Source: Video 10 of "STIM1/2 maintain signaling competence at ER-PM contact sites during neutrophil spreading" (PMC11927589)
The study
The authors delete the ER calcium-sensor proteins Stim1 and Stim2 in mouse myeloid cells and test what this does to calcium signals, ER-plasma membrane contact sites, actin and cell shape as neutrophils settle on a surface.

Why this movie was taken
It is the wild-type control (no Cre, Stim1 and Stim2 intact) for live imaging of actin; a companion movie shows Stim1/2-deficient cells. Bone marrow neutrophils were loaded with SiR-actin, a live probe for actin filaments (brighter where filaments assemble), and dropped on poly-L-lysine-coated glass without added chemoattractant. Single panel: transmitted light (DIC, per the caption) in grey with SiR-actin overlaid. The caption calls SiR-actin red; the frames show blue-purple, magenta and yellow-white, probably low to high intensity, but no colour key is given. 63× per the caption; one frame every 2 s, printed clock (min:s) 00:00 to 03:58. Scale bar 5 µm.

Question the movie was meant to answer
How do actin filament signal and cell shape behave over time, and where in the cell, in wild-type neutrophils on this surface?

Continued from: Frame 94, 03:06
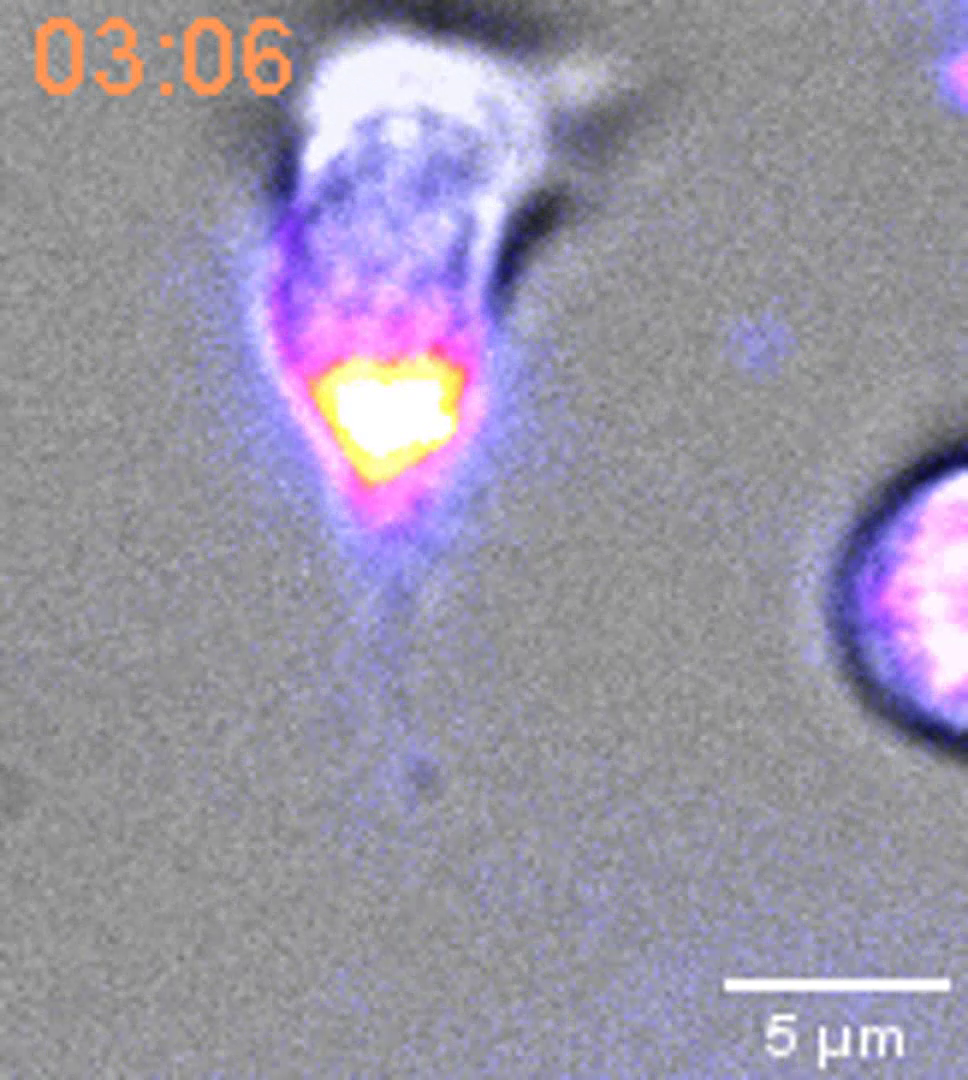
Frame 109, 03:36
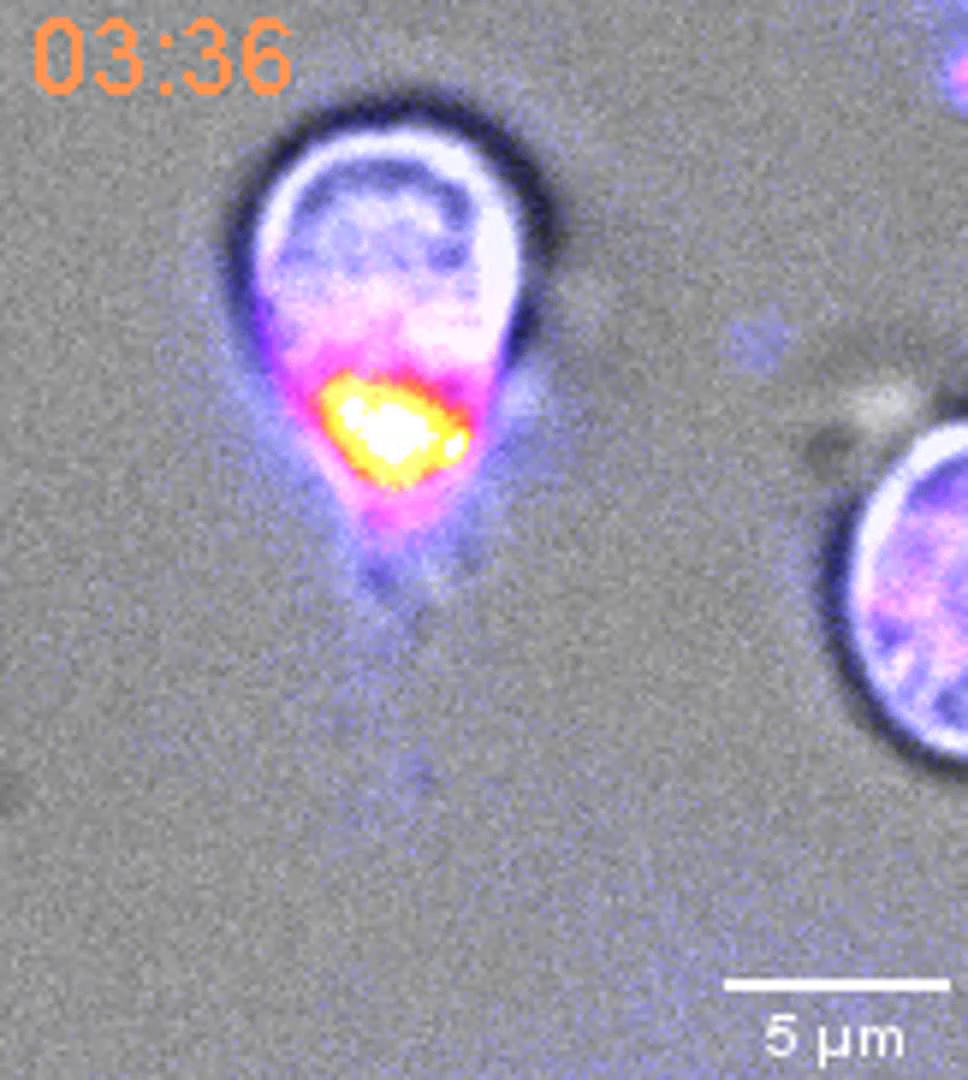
The neutrophil withdraws its front onto an almost stationary tail, making this a second pause in protrusion. The folded cap spreads toward one flank and persists until about 03:20, then smooths. The front edge falls back about 2 µm, mostly after 03:26, leaving a rounded dome about 6 µm wide on a cell about 9 µm long. At 02:06 the advancing tail caused most of the shortening; here the front does. Arp2/3-driven protrusion has probably stopped or lost its grip, letting cortical and membrane tension round the front, while adhesion may still hold the tail.

Polarity survives, as SiR-actin stays concentrated at the rear. The plug changes from a wedge into a smaller, oblique oval with a bright spot at one side from about 03:16, suggesting slow reorganisation rather than further build-up. The flank line seen at 03:06 shortens back toward the plug, so a contractile cortex was not spreading steadily forward.

The neighbour grows a small, actin-poor projection by 03:36.

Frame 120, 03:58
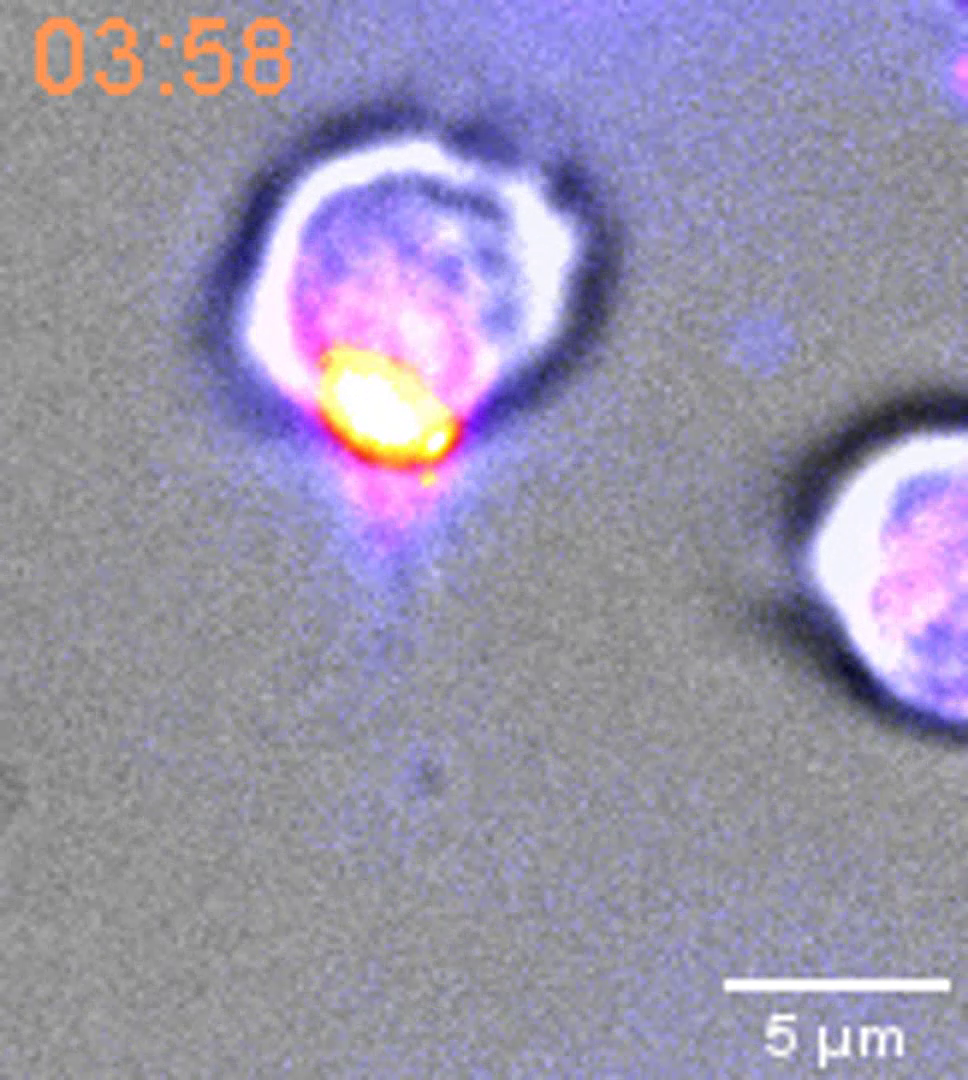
The neutrophil resumes protrusion after its second pause, on the flank it last favoured, while its rear stays put. Folds open on that flank at about 03:40, closer to the tail than the earlier sheet, and become a broad ruffle by 03:48. They then smooth into a lobe, so by 03:58 the body is about 7.5-8 µm wide without its front advancing. Arp2/3-driven branching probably opened the folds. Cytoplasm may then have filled the sheet, or tension drawn it back into the body. Return to the same side suggests that flank stayed easier to protrude through the pause, although one repeat could be chance. SiR-actin stays weak there.

The actin plug, already oblique, tilts further at the neck: its front edge moves about 0.5 µm forward while its rear edge hardly moves, leaving a dimmer tail stub behind. Uneven myosin II pulling, or the body swinging toward its new lobe, could explain this, but saturation hides any change in filament amount.

The neighbour's projection is likewise absorbed into a smooth bulge between about 03:44 and 03:54, so protrusion followed by smoothing is not unique to one cell.

Since about 00:40, this wild-type neutrophil has kept a persistent actin-rich rear while brief, actin-poor folds redirect its front. Calcium is not measured here, so any Stim dependence needs the companion movie.

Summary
A wild-type neutrophil, settling without added chemoattractant, breaks symmetry and divides its labour between a protrusive front and an actin-rich rear. It is round at 00:00, then extends ruffled folds from the site of a small projection by 00:10-00:30. SiR-actin lines the rear edge from about 00:40 and forms a U by 01:30, as the cell stretches to 15-16 µm. From about 01:36 the rear narrows and the U fills in. By 02:06 the signal is a dense plug in a short tail behind a smooth, rounded body about 10 µm long overall. Protrusion resumes from 02:12, passes to the opposite flank by 02:36 and back by about 02:50-03:00. It stops again by 03:36 and restarts at 03:40 on the side it last used, while the tail barely moves after about 02:36 and the plug settles at the neck. Arp2/3-driven branching probably opens the folds, and myosin II probably compacts the rear, although neither is labelled. The neighbour makes only small, transient projections; its SiR-actin signal rises from about 01:00 to 02:00 and later partly falls, without visibly gathering at one pole.

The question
The movie answers this clearly for one cell and only partly for wild-type neutrophils generally. SiR-actin changes from signal throughout a round cell (00:00) to a rear arc (01:00), then a plug in the tail (02:06), and stays polarised there (03:06, 03:58). Shape changes from round to elongated, then repeatedly shortens and re-extends, with folds appearing at the front where SiR-actin is weak. The filament amount remains uncertain: the plug saturates, cell thickness affects brightness, and the probe may under-report fast-turning front filaments. SiR-actin is also derived from jasplakinolide, which stabilises filaments and can alter their turnover (PMC12684325). The neighbour is cut off by the field edge, and its rising signal may partly reflect rounding up. The single Stim1/2-deficient cell in the companion movie also polarises with SiR-actin at its rear, but its brightest patch is smaller and briefer. One cell per genotype, with unknown display scaling, cannot establish a Stim effect.

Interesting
1. Protrusion begins about 30 s before the rear actin arc appears. The front may therefore set polarity and position the rear. The order is clear here, but causation is unknown. Image a myosin II reporter and a genetically encoded actin reporter together, then inhibit Arp2/3 or ROCK in turn.

2. The front stalls twice, near 02:06 and 03:36, and then regrows while the rear plug persists. After the first stall the folds swap flanks; after the second they return to the flank last used. Membrane tension or front signalling may fluctuate beneath a stable rear memory. I am confident of the stalls, but two do not establish a rhythm, and one return does not establish a preferred side. Track many cells for longer, with a tension probe and a calcium sensor.

3. A tiny spot stays fixed where the cell body once lay, with a faint streak between it and the tail from about 02:06 to the end. The tail may be tethered by a retraction fibre, which would explain its stalling. The Stim1/2-deficient cell leaves a similar faint trail behind its withdrawing tail, which favours a cell-derived strand. My confidence in a mechanical tether is still low, since the spot could be material already on the glass. Test with a membrane dye and interference reflection imaging, or by cutting the streak with a laser.

